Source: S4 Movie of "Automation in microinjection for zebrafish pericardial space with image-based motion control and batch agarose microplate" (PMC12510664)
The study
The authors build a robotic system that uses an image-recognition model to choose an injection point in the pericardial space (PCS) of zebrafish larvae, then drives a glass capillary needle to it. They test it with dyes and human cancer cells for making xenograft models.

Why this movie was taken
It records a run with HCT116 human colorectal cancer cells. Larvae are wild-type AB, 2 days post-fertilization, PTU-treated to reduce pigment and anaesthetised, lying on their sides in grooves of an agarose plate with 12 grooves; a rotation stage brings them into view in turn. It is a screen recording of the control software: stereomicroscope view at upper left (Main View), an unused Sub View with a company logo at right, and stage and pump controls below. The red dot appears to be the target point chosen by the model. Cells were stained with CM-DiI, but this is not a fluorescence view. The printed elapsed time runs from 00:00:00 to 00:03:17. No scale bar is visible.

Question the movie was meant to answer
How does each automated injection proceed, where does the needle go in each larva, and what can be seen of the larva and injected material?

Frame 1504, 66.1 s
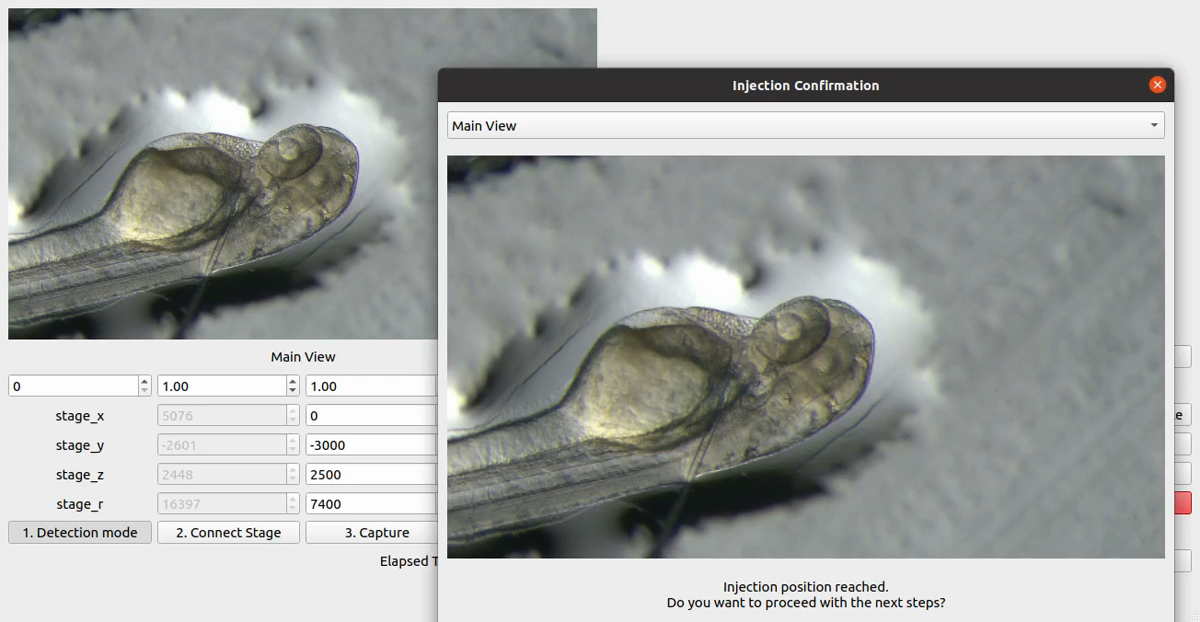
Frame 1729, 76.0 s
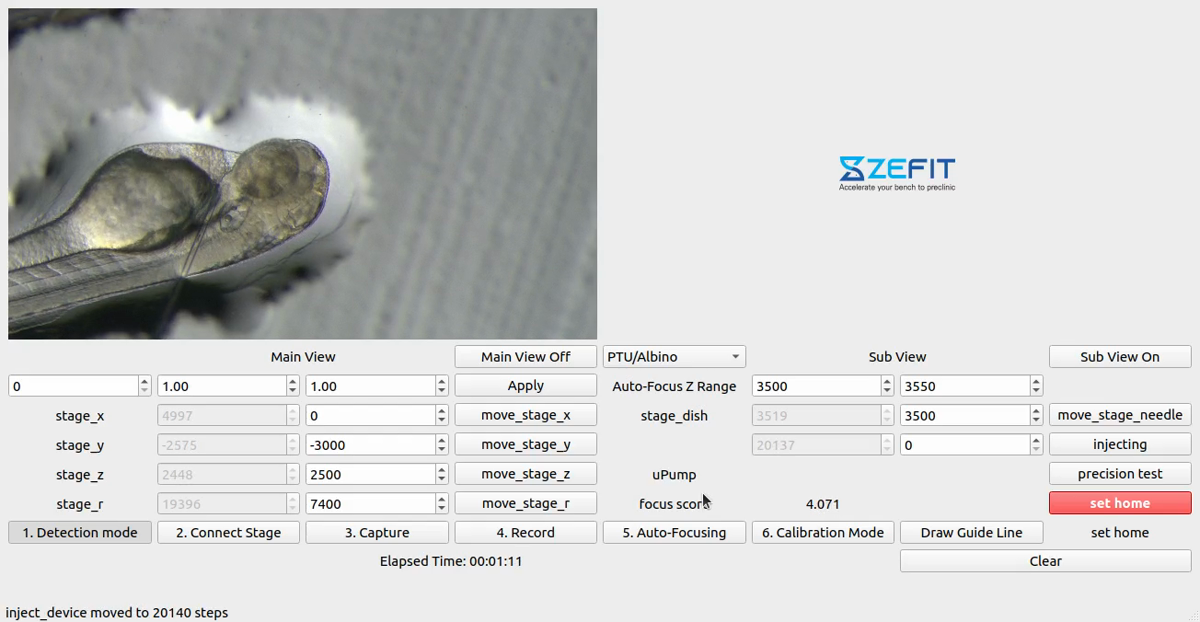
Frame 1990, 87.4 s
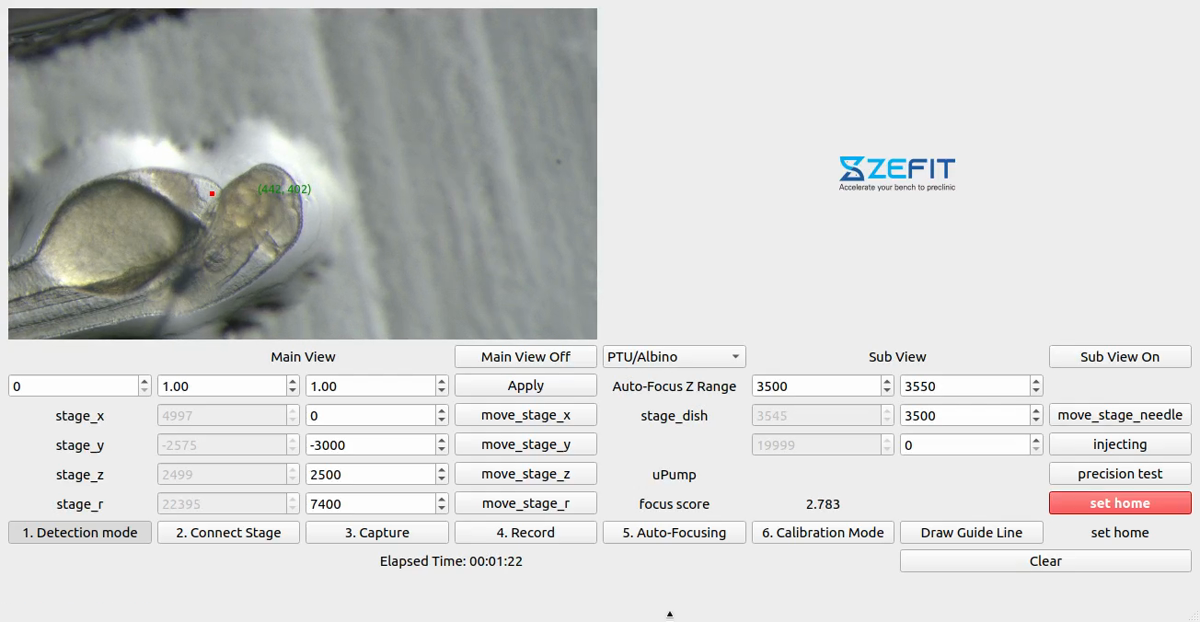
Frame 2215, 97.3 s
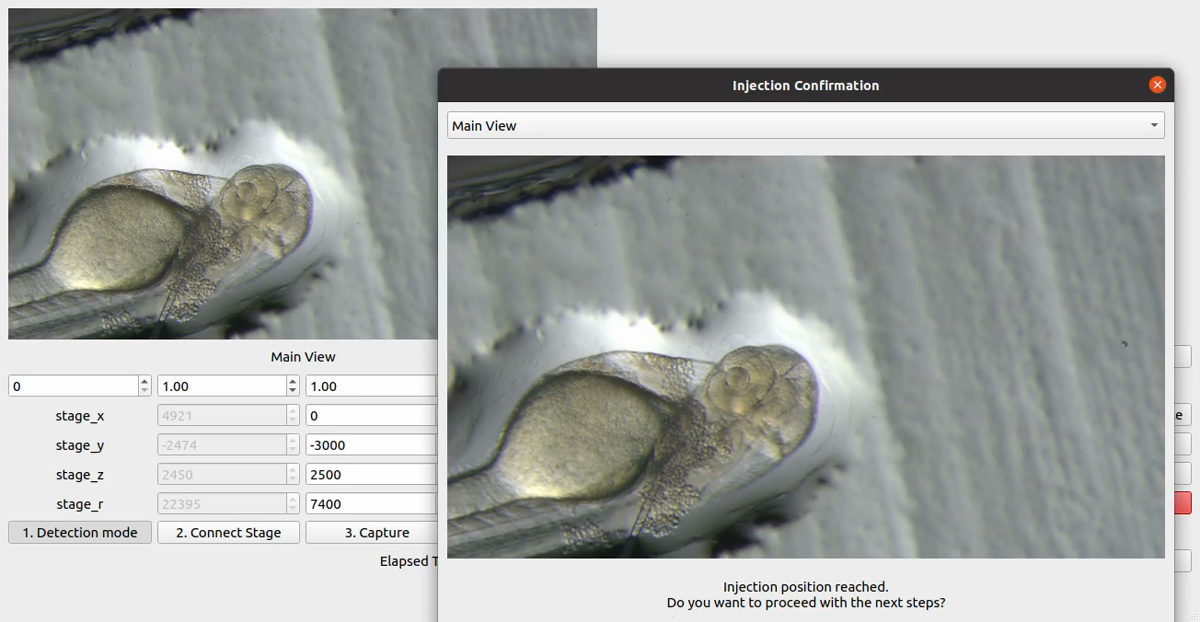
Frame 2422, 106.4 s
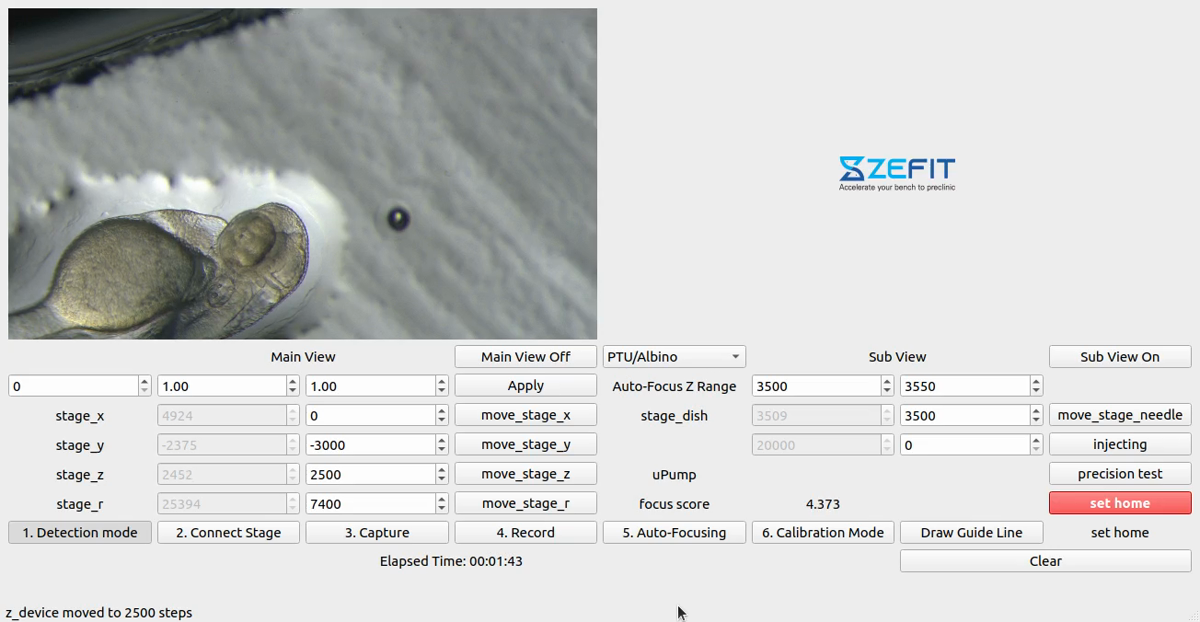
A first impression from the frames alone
The pericardial region fills in discrete steps, after a variable delay, while larva and needle are still. Seen: darkening and yolk displacement come as jumps separated by roughly one to a few seconds while the eye holds still and the confirmation window is open. Inference: separate pump pulses, perhaps triggered by an operator during the confirmation window, or intermittent release through a partly clogged tip. If the steps are single pulses, step size could become a label-free measure of dose and of the cavity's compliance.

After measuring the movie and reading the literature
Cancer cells enter heart cavity in separate pulses
In all 12 zebrafish larvae of one run, injecting cancer cells filled the cavity around the heart in two to four jumps about 1.4 seconds apart, while dyes in two other runs went in as one jump, and the three longest waits ended just after the needle was backed off slightly.

What cannot be tested comes first: the movies contain no pump record and no cell count per step, so the cause of each step is inferred.

What is seen is clear. When HCT116 cells are injected into the pericardial space, the yolk front is pushed back in jumps in 12 of 12 larvae: two to four steps each, 30 in total, a median of 1.41 s apart, with nearly flat plateaus. A smooth ramp with the same noise never reproduced both steps and plateaus in 1,000 simulations per larva, although step count alone would not exclude a ramp in several larvae. Agarose beside the larva shows no matching jump. No duplicate samples or focus moves explain it. Anything faster than about 0.35 s is unresolved.

Three details of the original description fail. Overall darkening is not consistent. The head outline changes with the largest steps. And the needle was not always still: the status line logs it being backed off in larvae 1, 3 and 10, the three with the longest waits (2.5, 5.6 and 4.6 s against 0.7-1.4 s), and filling began within 0.7 s of the last jog. A blocked tip is a plausible reason, but in three larvae the retraction may merely coincide with a renewed pulse.

Other runs give a comparison. SW620 cells enter in two to four steps in 10 of 10 reliable windows. Phenol red gives one step in 12 of 12 larvae and trypan blue in 11 of 12, before the Yes click. An earlier, dimming-sensitive count gave trypan blue one to three, and phenol-red area went on rising after the dialog closed, so the dye result is limited to the main rise within a short window. Substance and session are confounded. Repeated pump pulses, probably by an operator watching a cell-laden needle, remain the simplest account.

Step size as a dose label is not supported: all 12 HCT116 larvae filled, but 9 of 12 had cells at 1 day and 9 of 12 engrafted at 4 days, while SW620 larvae were all positive. Larval order is not given, so individuals could not be matched.

The passages read in the source paper do not describe pulses or jogs. A related robot paper already reports partial clogging by cells, repeated injections judged by eye, and slight withdrawal to reduce obstruction. What is left is a modest technical count: 'automated' cell runs contain several deliveries and some hidden needle adjustments.

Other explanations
1) One sustained pressure with intermittent release through a clogging tip (about 10%). For: uneven steps, slow rises in larvae 6 and 9, slow creep in larva 3. Against: nearly flat plateaus. Untested: needs pressure log.
2) Needle movement producing the steps (under 10%). For: jogs precede filling in 3 larvae; in S5 larva 2 jogs coincide with change. Against: 9 of 12 S4 larvae step with no logged move during the steps.
3) Larval twitches (about 3%). For: head residual jumps at the largest steps. Against: larvae 6 and 9 step with a quiet head; changes last and run one way.
4) Recording or focus artefact (about 1%). Against; agarose control.
5) Automatic pulse train (about 15%, a variant of separate pulses). For: first steps come 0.7-1.4 s after arrival in nine larvae. Against: number and spacing vary.
6) Step size as cell-dose label: not supported. 12 of 12 S4 larvae fill but 9 of 12 have cells at 1 dpi and 9 of 12 engraft at 4 dpi. SW620 larvae, mostly with smaller image change on a different scale and ROI, were 12 of 12 positive. Plate order is not given, so step size was not tested larva by larva, and later cell loss is possible.

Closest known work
PMC13055049 (opened at matching passages), Automated microinjection for zebrafish xenograft models. Same: cell-loaded needles often partially clog; multiple droplets or injections are given until the desired size is seen; slight withdrawal after puncture reduces obstruction; air-pressure pulses. Different: vasculature/DoC, perivitelline space, hindbrain; no filling time course or cell-versus-dye pulse count in the passages read. Left as new: the pericardial site, and counts from the movie itself (two to four steps with cells, one with dye).
PMC12510664 (source, opened): does not describe the steps in passages read.
PMC6357019, PMC10825123, PMC11842578 and PMC8551382: search openings only, not opened.

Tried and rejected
Mean wedge brightness: inconsistent in sign. First popup detector missed the other movies, redone in a check. First dye counts: dialog icon and dimming contaminated; a check still scored 1-3 steps for S2 (6 larvae at 1, 5 at 2, 1 at 3), against my reading; a dimming-invariant colour fraction with the same step rule gave 1 in 11 of 12, and 12 of 12 for S1. A 13th S2 bout at the end of the file is truncated and dropped. In a check, extending beyond the dialog adds a second 'step' in one S2 and three S1 larvae, as dimming lifts or the needle and larva move; these could not be cleanly separated from real entry. Status line clearing near first steps fits a message timeout, since it also clears without filling (larva 3 at 44.3 s, larva 10 at 150.4 s). S5 latencies after last jog are floored by the analysis start, and S5 larva 2 filled mostly before it. S5 steps are fractions of a small total change and had no null simulation. S3 not scored.

